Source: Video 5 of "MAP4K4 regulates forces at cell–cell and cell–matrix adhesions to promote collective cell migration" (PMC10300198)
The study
The authors use A431 human squamous epidermoid carcinoma cells, which at low density grow as small clusters that migrate together. They remove, inhibit or overexpress MAP4K4, a serine/threonine kinase, and examine migration, cell-substrate and cell-cell adhesions, the cytoskeleton and forces.

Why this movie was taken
It belongs to a live-imaging set comparing control clusters with cells infected to express wild-type MAP4K4 fused to eGFP. By file number and caption, this is an eGFP-MAP4K4 movie. However, green in the two frames checked is mostly scattered specks, also over empty background, so a swap with the control movie cannot be ruled out. Single panel: DIC (grey) shows cell shape; green is the eGFP channel, reporting the fusion protein where expressed. Confocal, 40x objective, one frame per minute, 120 frames, about 2 h. No clock or scale bar is visible.

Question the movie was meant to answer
How do the cells of a cluster, and their contacts with neighbours, behave over time when MAP4K4 is overexpressed?

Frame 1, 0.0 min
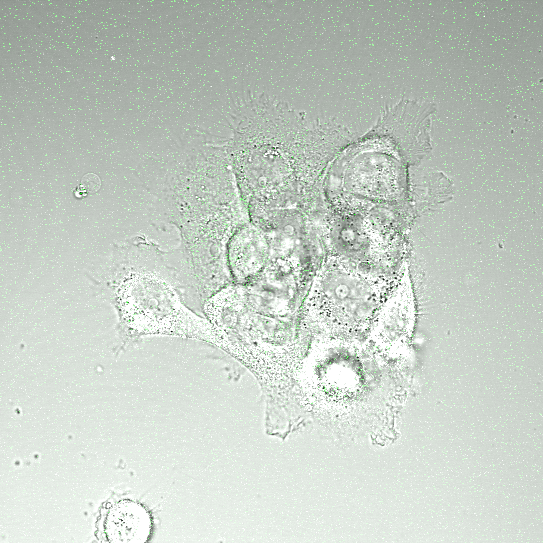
These A431 carcinoma cells form a cohesive cluster of roughly ten, each pulling on the substrate through integrin adhesions and on its neighbours through cadherin junctions. In such clusters, Arp2/3-driven lamellipodia normally extend the outer edge while actomyosin contracts behind it, and junctions carry the load so that the group moves as one. In other cells MAP4K4 is reported to dissolve focal adhesions and speed their turnover (PMC5955425); the experiment asks whether excess kinase upsets the balance between protrusion, traction and cell-cell cohesion.

At the start, the cluster is spread and joined but not uniform. Peripheral cells extend thin, broad lamellae with spiky or ruffled margins on several sides, so no single leading front is evident. On one flank, a cell body sits well outside the group, still linked by a stretched process; its smooth, inward-curving free edge suggests tension between anchored ends. Inside, tightly apposed cells share sharp borders, and some appear to overlap. One tall, rounded cell at the lower part of the cluster could be mitotic or loosely attached; a single frame cannot decide. Another round cell lies apart.

Specks also cover cell-free substrate, but they are about four to five times denser over the flat cells facing the outlier and near background over a granule-rich inner cell. This suggests cells carry different amounts of eGFP-MAP4K4, all dim; autofluorescence may add to the signal.

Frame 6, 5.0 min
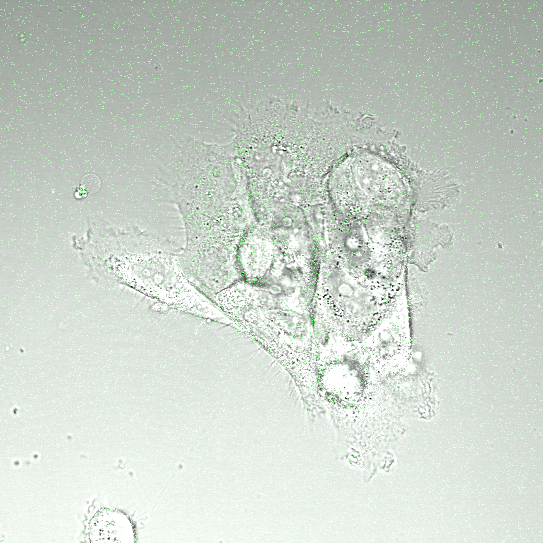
The cluster's edge is turning over quickly: some cells release and retract while others advance, and the contacts hold. On the flank, the outlying cell loses its lower anchorage mostly between 2 and 3 min. Its broad body becomes a narrow spindle while its outer lamella reaches further from the group. The neighbouring foot below has also withdrawn, so the curved free edge between them shifts inward and straightens. Fine fibres project from the withdrawn margin, probably retraction fibres still attached to the substrate. Such abrupt shortening suggests that adhesions gave way under actomyosin tension, though the movie does not show adhesions or myosin.

Elsewhere, the upper lateral fan collapses around 3–4 min, while ruffling lamellae spread over the top and downward from the base. The outlying cell stays joined, and most internal borders persist, so release is at the substrate rather than between cells. The tall, rounded cell has neither divided nor flattened. The eGFP signal marks cell bodies unevenly but is too sparse to place the fusion at adhesions or edges, so this turnover cannot yet be attributed to excess MAP4K4.

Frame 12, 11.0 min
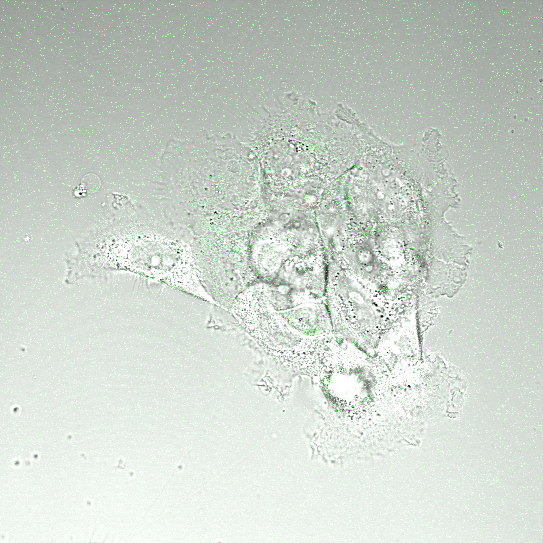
The cluster moves from release into renewed spreading. The flank edge that had pulled back under tension resumes protrusion: from about 7–8 min, small ruffling lamellae push out among its retraction fibres and enlarge through 11 min. This local switch probably reflects Rac–Arp2/3 actin assembly returning as contractility or edge tension falls, though neither is measured here. The outlying cell keeps its junction, its body broadening and its tether shortening, while thin lamellae from it and its upper neighbour fill the notch between them.

On the opposite flank, separate fans grow into a nearly continuous lamella. At the base, a tapering protrusion gives way to a broad fan, its tip drawing back as its sides spread. The domed upper cell loses its sharp outline after 9 min, perhaps flattening, though a focus shift could contribute. The long central border persists, so spreading has not cost cohesion. With protrusion still on several sides, the group gains little net displacement, whereas the isolated round cell crawls out of view by 11 min, leaving only fine trailing fibres.

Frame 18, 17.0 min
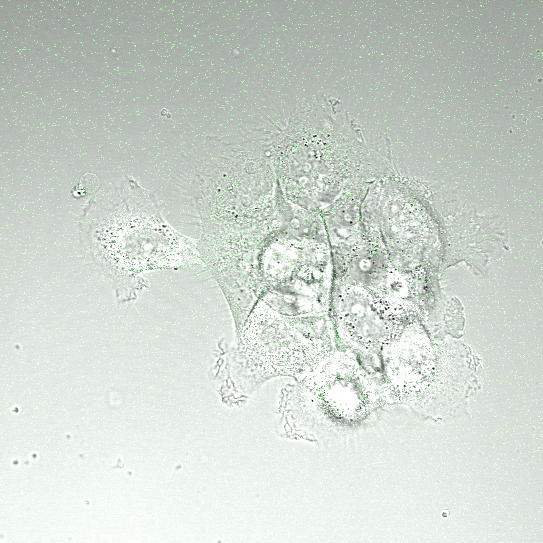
The cluster swings back from spreading to withdrawal at most of its edges, while its contacts narrow on one flank without visibly breaking. The outlying cell's tapered tail lets go mainly between 12 and 13 min and recoils into a compact body, consistent with contractile force exceeding local attachment. By 14–15 min the cell protrudes from its lower side, and its nucleus shifts away from the group as the inner cell bodies drift the opposite way. Only a short, narrow neck still joins it to its upper neighbour, whose lamella has retreated and left fibres, so the notch that had been filling reopens.

The opposite lamella breaks into a spiky fan and a smaller ruffle, and the basal fan withdraws, leaving fibres. By contrast, the lower flank cell keeps advancing and flattens outward, with a curved edge between its protrusion and the basal fan suggesting tension. The long central border persists, so tight interior cohesion coexists with weakening at the periphery; MAP4K4's contribution remains untested here.

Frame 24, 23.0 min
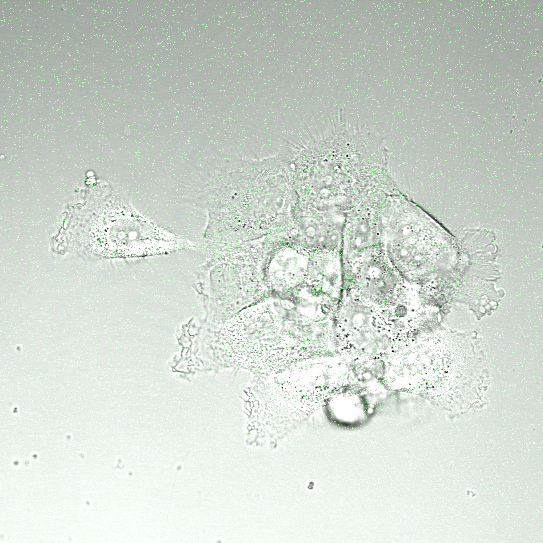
The cluster repeats its cycle of protrusion, overstretch and release, while the outlying cell polarises away from the group. That cell withdraws its lower protrusion and, by 22–23 min, spreads a ruffling front on its outer side as its rear tapers into a thin, intact tether. It is probably pulling against a remaining junction, much as in contact inhibition of locomotion, though force is not measured.

On the opposite flank, the spiky fan is drawn into a long, narrow process by 20 min, then recoils and folds by 21 min; the same cell makes a new ruffling fan by 22–23 min. Meanwhile its upper free edge straightens into a sharp line, suggesting a contractile actomyosin cable between anchored points. The top lamella also retracts, leaving fibres.

The lower flank and basal cells extend their ruffling lamellae outward, and protrusion returns along the once-smooth edge above. The tall cell stays rounded as the margin beside it withdraws. The long central border holds, so releases remain mostly at the substrate.

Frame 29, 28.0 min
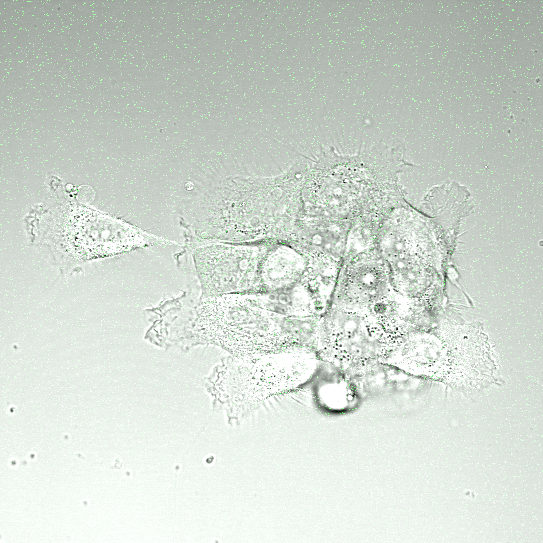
The cluster becomes lopsided: three cells on the outlier's flank advance together while the top and opposite margins give way, so the group may be starting to bias its movement, although the interior has drifted only slightly. The outlying cell keeps crawling outward behind its ruffling front, and its tether holds. The cluster margin at the tether's base moves out with it, forming small ruffles, while the intercellular border in line with the tether becomes sharp and straight from about 26 min. This suggests the outlier's pull is transmitted into the group through junctions, though refocusing could also sharpen borders.

The lower flank cell extends its front, and the basal cell swings the same way, withdrawing its underside onto retraction fibres and developing a rounded rear by 28 min, where its contact beside the tall cell seems to loosen. On the opposite flank, the fan's lower part collapses by 27–28 min, leaving fibres, while its upper part spreads upward as the taut edge shortens and curves. The long central border tilts but persists.

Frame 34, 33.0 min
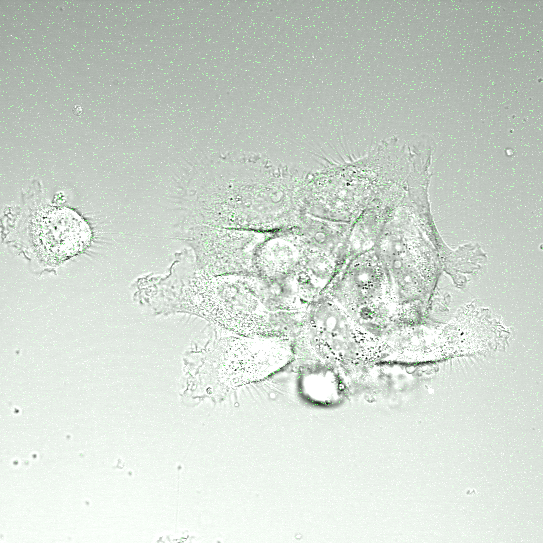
The outlying cell breaks free, the first complete loss of a cell-cell link in this movie. Its front keeps crawling outward as its tether thins through 31 min; by 32 min the tether is gone and the rear has recoiled into a rounded back bristling with retraction fibres. Such fast recoil implies stored contractile tension. One-minute sampling hides whether the junction failed or the process itself tore, so this need not be cadherin failure.

The cluster responds at the tether's former base: the aligned border loses its sharp outer part, as expected if a pulling load disappeared, while the upper flank cell spreads a ruffling lamella outward and over the top by 33 min.

On the opposite flank, the old fan collapses, a new one emerges lower down by 31–33 min, and a curved, probably tense edge spans the gap above it. The cell below elongates outward too, weakening my suggestion of group bias. The central border bends but holds, so separation remains peripheral. Before leaving, the outlier's dim eGFP signal was not clearly stronger than that of the cells it left, so its departure cannot be assigned to a higher MAP4K4 level.

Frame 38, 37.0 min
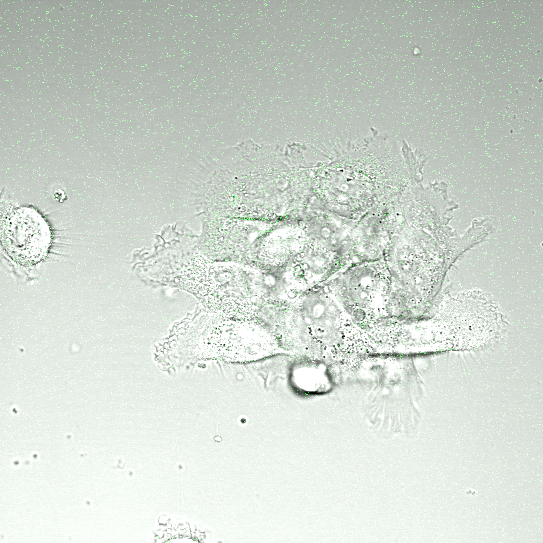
The cluster relieves tension at one margin by protruding over it, while its interior contacts rearrange without opening. On the flank opposite the outlier, the curved edge stays taut to 35 min between two narrowing fans. By 36–37 min the upper fan has shrunk to a strap and a ruffling lamella fills the concavity, probably as actin assembly resumes once anchorage or contractility falls. The lateral fan also thins into a strap.

The long central border loses its straight upper stretch around 35 min, and by 36–37 min a curved border arches over the neighbouring cell. Junction remodelling or sliding of overlapping cells could explain this, though refocusing may contribute.

Beneath the lower cell, a new ribbed fan grows rapidly from 34 min, possibly from an overlapped, out-of-focus cell. The basal cell beside the outlier's former flank advances outward, its rear tapering toward the cluster. The freed outlier crawls steadily away, showing that it can move independently. The tall cell remains rounded.

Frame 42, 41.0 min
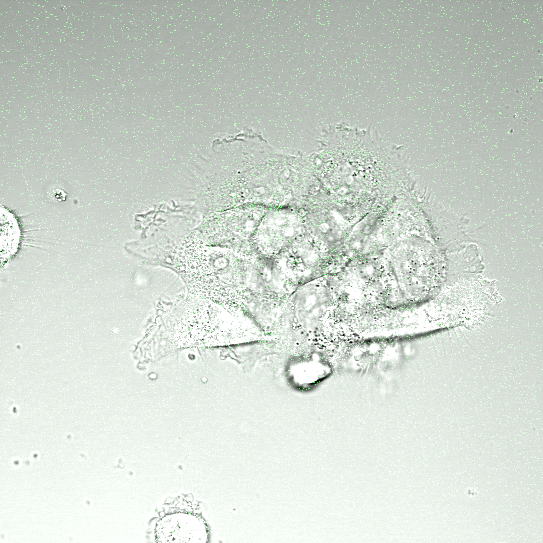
The cluster is again letting short-lived protrusions collapse while others build, suggesting these lamellae rarely gain stable anchorage. The ribbed fan beneath the lower cell is widest around 38 min, folds and narrows through 39–40 min and is nearly gone by 41 min, so it lasted roughly seven minutes. Above, the lateral strap recoils by 39 min. The lamella that filled the concavity advances to about 39 min, then withdraws onto retraction fibres, leaving that cell rounded with a small new ruffle below.

Protrusion shifts elsewhere: two ruffling lobes advance over the top, and the basal cell on the outlier's former flank extends outward as its underside straightens, probably under tension.

Inside, the arched border fades from 39 min while an oblique border sharpens nearby. Such quick changes favour overlapping cells shifting in depth over lasting junction remodelling, weakening my previous reading; no gap opens. The outlier keeps crawling away, while a single round cell approaches from below, ruffling toward the cluster.

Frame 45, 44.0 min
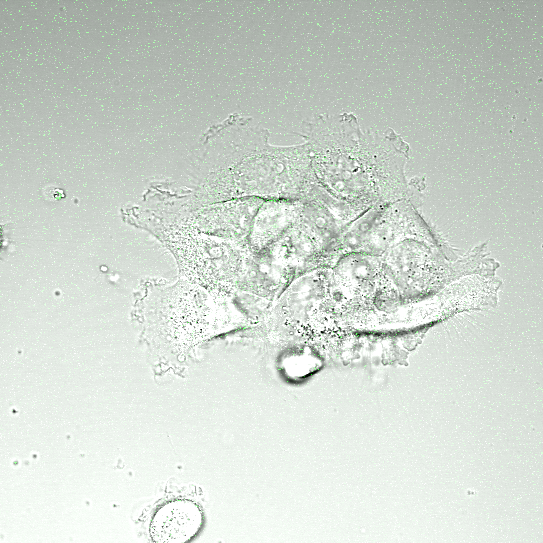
The cluster restarts protrusion at the sites it has just abandoned, so a collapsed edge is not silenced for long. Beneath the lower cell, where the ribbed fan vanished by 41 min, rounded ruffles flatten into blunt, substrate-hugging lobes by 43–44 min, probably because actin assembly resumes and new adhesions catch. Over the top, both lobes advance while the margin between them becomes a smooth, inward-curving edge from 42 min, as expected of a contractile edge spanning two anchored protrusions.

On the flank opposite the outlier, the free edge straightens as the remaining lamella withdraws, and the ruffle below widens into a fan. The basal cell on the outlier's former side spreads its front sideways and shortens its straight underside; its neighbour above swaps a tapered process for a small ruffling tip.

Inside, an arched border reappears within two minutes without any gap, strengthening the case for shifting overlap or focus over junction remodelling. The single cell below keeps ruffling toward the cluster, still without contact.

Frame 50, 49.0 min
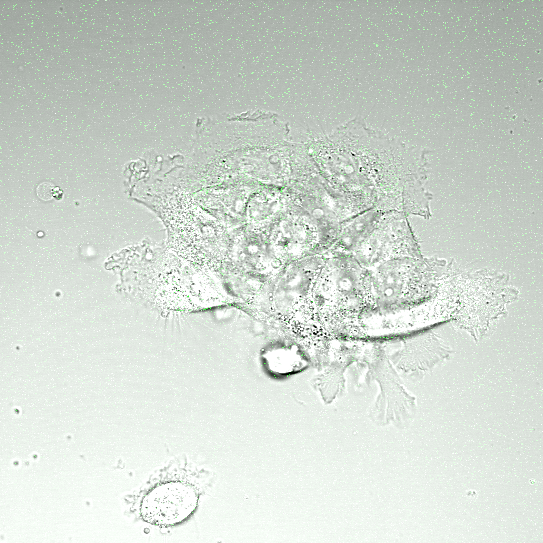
The cluster now sorts its trial protrusions, letting some extend while an unproductive one is reeled in. Beneath the lower cell, one blunt lobe lengthens from 46 min and by 49 min is a narrow stalk ending in a ribbed fan, with smaller fans beside it. Its continued advance supports my guess that new adhesions caught there, and the ribs may be actin bundles or folds.

The basal cell on the outlier's former side repolarises: its lower protrusion tapers to a tail by 46–47 min, then releases by 48 min, leaving retraction fibres, while its upper front pushes outward. Detachment under contraction may let protrusion concentrate at that remaining front.

Over the top, lamella fills the curved edge between the lobes by 46 min, so tension there did not block actin-driven advance for long. The interior stays closed. The tall cell remains rounded and shifts gradually along the margin, favouring loose attachment. The single cell keeps crawling toward the group without contact; the freed outlier has left view.

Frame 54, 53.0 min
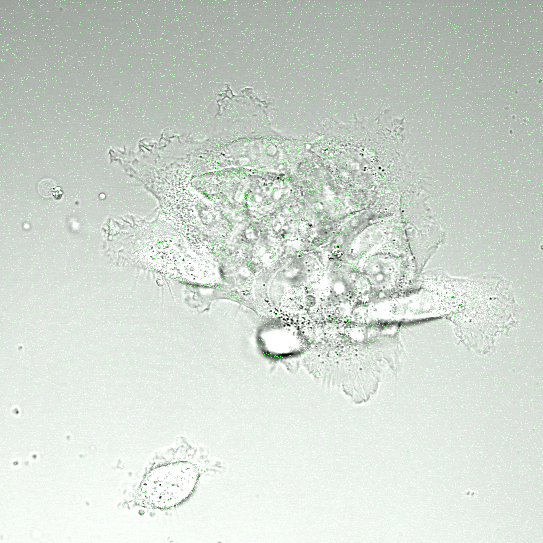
The cluster shows how heavily a single protrusion can load its neighbours. Beneath the lower cell, the stalk lengthens and narrows through 51 min, then recoils into a folded mass by 52 min; a neighbouring strip draws back by 53 min, leaving retraction fibres. As the stalk fails, the lower cell's body and the tall rounded cell both jump toward the group's interior, as expected if the stalk had been holding stored tension. The rounded cell's shared movement suggests it is mechanically coupled to the cluster, not simply resting nearby. This corrects my view that the stalk's adhesions had caught: they held only briefly. By 53 min a broad, ribbed lamella replaces it.

On the flank opposite the outlier's, a lamella spreads beyond the straight free edge, while the top lobe narrows as its ruffled tip advances. The outlier-side basal cell shifts outward but stays joined by a curved, probably tense margin. Interior borders bend without opening, and the single cell crawls closer without contact.

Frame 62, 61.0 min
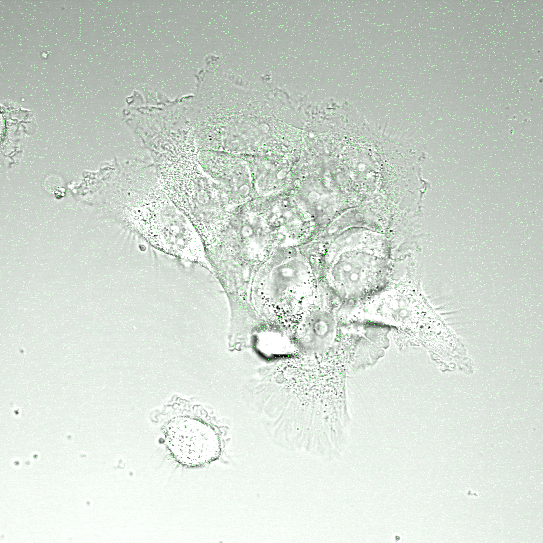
The cell beneath the cluster now moves its body into its protrusion instead of merely testing the substrate. Its ribbed lamella narrows into a long stalk ending in a fan by 56–57 min, and the tip folds back by 58 min. By 60–61 min lamella spreads from the sides into a broad fan. Meanwhile its nucleus, with one prominent nucleolus, travels outward, identifying the fan's owner and supporting my guess of an overlapped cell. The tall cell does not jump this time, so this release probably discharged less tension.

On the flank opposite the outlier's, the elongated cell withdraws its lateral fan onto retraction fibres and turns its front downward, while the lamella above also retreats. The top lobes widen and merge into a nearly continuous lamella.

The outlier-side basal cell spreads further outward, its rear still joined as the margin behind it lengthens into a smooth, probably tense curve. The single cell releases its tail at 56–57 min, rounds up and advances without contact. A ruffling cell, perhaps the freed outlier, reappears on its former side.

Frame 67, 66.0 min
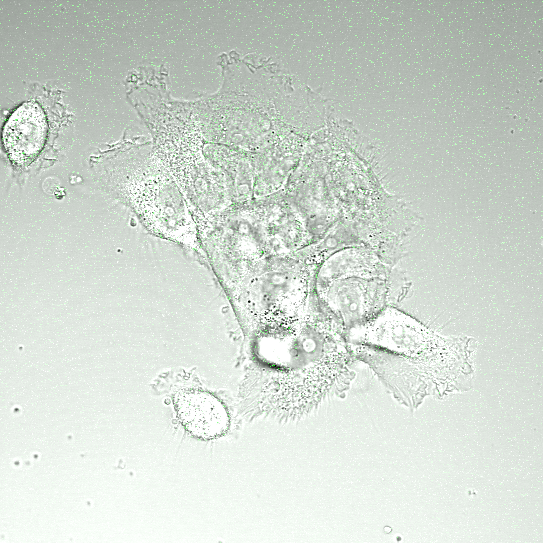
The cell beneath the cluster stops following its protrusion, weakening my view that it was relocating its body. Its fan is longest at 62 min, narrows and swings toward the single cell by 64 min, then shortens into a broad, serrated lamella bristling with retraction fibres. Its nucleus travels outward until 64 min, then slips partly back, suggesting that lost anchorage left contraction unopposed; the tall cell barely moves.

Beside it, the elongated cell widens its front. A ribbed fan below it reshapes and by 66 min forms a broad sheet with that front, while its rear stays joined by a narrow neck. On the outlier's flank, the curved margin loses its lower foot by 63–64 min and straightens, probably still tense, and the cell above pulls in its lateral front.

Over the top, the lamella splits again around a deepening concave edge. The interior stays closed. The single cell nears the basal lamella, its ruffles now mostly on the far side; contact is not clear. The returning cell, possibly the outlier, crawls back toward the group, ruffles leading.

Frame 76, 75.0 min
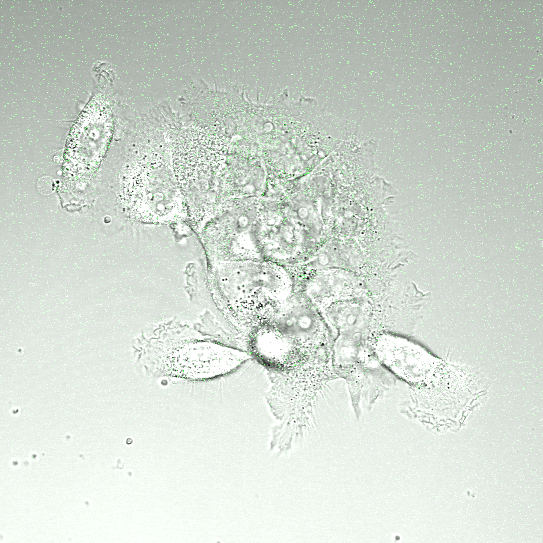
Two single cells meet or closely approach the cluster, and neither simply merges: both redirect their protrusions, much as in contact inhibition of locomotion. The returning cell ruffles toward the outlier-side margin and appears to touch it around 69–70 min. By 72–75 min it has stretched into a spindle roughly parallel to that margin, ruffling at both ends, while the facing cluster cell withdraws onto retraction fibres. The cell from below crawls up along the cluster. By 74–75 min its tapered rear touches the tall rounded cell while its lamella points away; whether junctions form is unknown.

Beneath the cluster, the serrated lamella withdraws by 68 min. A ribbed fan then grows beside it into a stalk, again narrowing by 75 min, while the nucleus I assigned to this fan moves inward, so protrusion and body movement remain uncoupled. The elongated cell draws in its rear and nearly separates, its link uncertain.

Both top lobes collapse from 70 min. The straight outlier-side margin bows outward as the cell behind it bulges, suggesting less tension. The interior stays closed.

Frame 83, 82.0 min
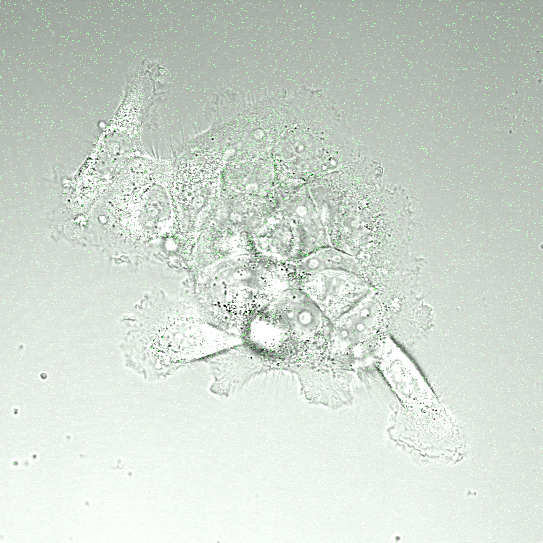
The returning cell now joins the cluster's flank, so my claim that neither visitor simply merges needs correcting for this one. From about 78 min the gap between it and the facing cluster cell fills with lamella. By 80–82 min the two bodies lie broadly side by side with ruffling mostly along their shared outer edge, though cadherin junctions and lasting adhesion remain unproven. The once-taut margin below also spreads and loses its bowed outline.

The elongated cell does not separate: its rear stays at the cluster's corner while its front crawls away, drawing the body into a straight strap. Nearby interior borders sharpen and straighten from 80 min, probably as its pull reaches them, though refocusing may contribute. The visitor from below similarly spreads its front outward while its rear holds beside the tall cell.

Beneath the cluster, the old stalk shortens by 77 min into low lobes. Another slender process lengthens through 80 min, then is gone by 82 min, so anchorage there remains brief.

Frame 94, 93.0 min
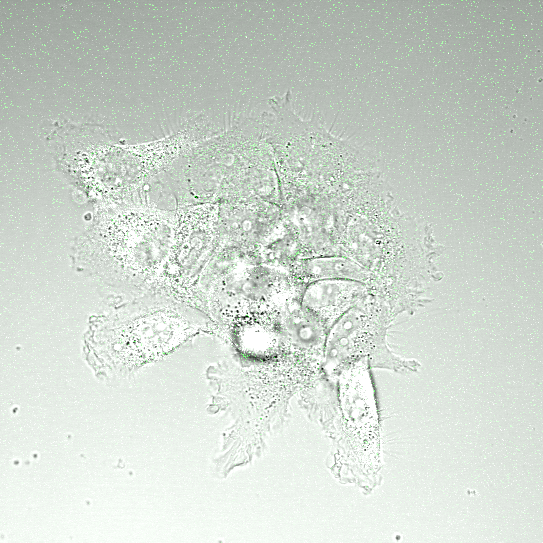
The returning cell becomes more firmly incorporated as the cluster's top lamella spreads toward its upper arm. Together they enclose a small, apparently cell-free pocket by 88–89 min, which shrinks and is largely obscured by 93 min, probably by overlapping lamella. Their outer edges now form one straight, probably tense margin, supporting integration, though not proving cadherin junctions. The top lamella then withdraws, leaving fibres.

On the flank opposite the outlier's, a broad lamella is drawn into a long stalk with a small fan by 88 min and recoils by 89 min, leaving retraction fibres; a shorter process grows below it by 91–92 min. Anchorage there too is brief.

The elongated cell swings beneath the cluster while its rear stays joined. As its pull changes direction, the straight interior border nearby curves and the cell above becomes more domed. This fits load transmission through contacts, though focus could contribute.

Beneath the tall cell, short-lived points give way to a broad lamella from 88 min; cytoplasmic granules enter its base before its tip narrows and folds. The visitor from below crawls outward, its rear thinning near the cluster. Interior cohesion survives this turnover.

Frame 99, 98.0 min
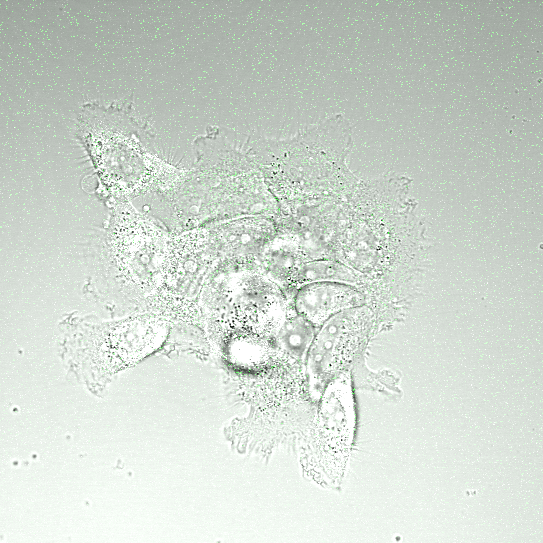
The visitor from below loses its tapered rear link between 94 and 95 min: the tail recoils into a rounded back while its lamella keeps moving outward. This suggests an attachment failed under front-to-rear tension, but not whether it was a junction or a substrate adhesion. The cluster then spreads a thin, ruffling lamella into the gap, so full separation is uncertain.

The returning cell withdraws its outer side onto retraction fibres and turns its ruffling front toward the top, while the straight margin it shared with the cluster breaks up. It remains connected, but as a still-polarised cell, which tempers my claim of firm incorporation.

Beneath the tall cell, the folded tip collapses by 95 min and a ribbed fan emerges beside it, broadening to 97 min before its edge begins to withdraw. The elongated cell swings closer to it with its rear still held. Over the top, new lobes form around concave edges. An arched interior border sharpens from 96 min without a gap, so shifting overlap or focus remains plausible.

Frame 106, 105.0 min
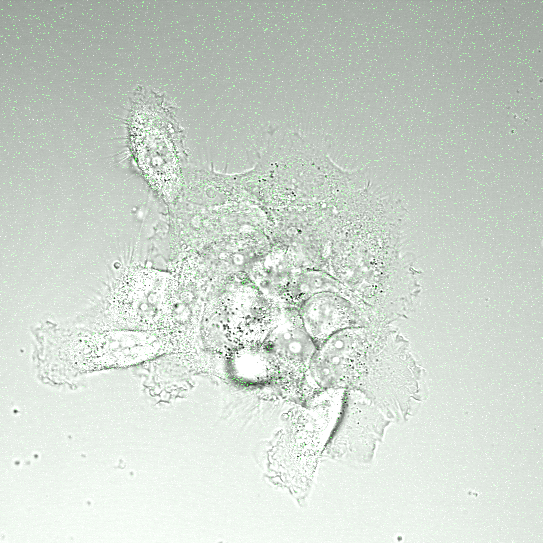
The returning cell undoes most of its integration: its broad contact with the flank cell narrows to a short neck by 99 min and gives way between 100 and 101 min. It compacts into a spindle with a ruffling outward front and a narrow rear still meeting the cluster's upper margin, while the flank cell recoils the other way, leaving fibres across the gap and a smooth upper edge. The recoil of both cells suggests that opposing pulls overcame an already shrinking contact, further tempering my claim of incorporation. A small lamella enters the gap by 105 min.

Beneath the tall cell, the ribbed fan narrows to a strip by 102–103 min, then collapses onto retraction fibres; the tall cell does not jump inward, suggesting little load was released. Beside the elongated cell, a small process is replaced by a broad lamella from 103 min. The neighbouring inner cell loses its tapered lower end and rounds up by 102 min, perhaps as local pull falls.

The visitor from below stretches outward, its rear overlapping or abutting cluster lamella again. The top margin retracts into concave, probably tense edges, while the interior stays closed.

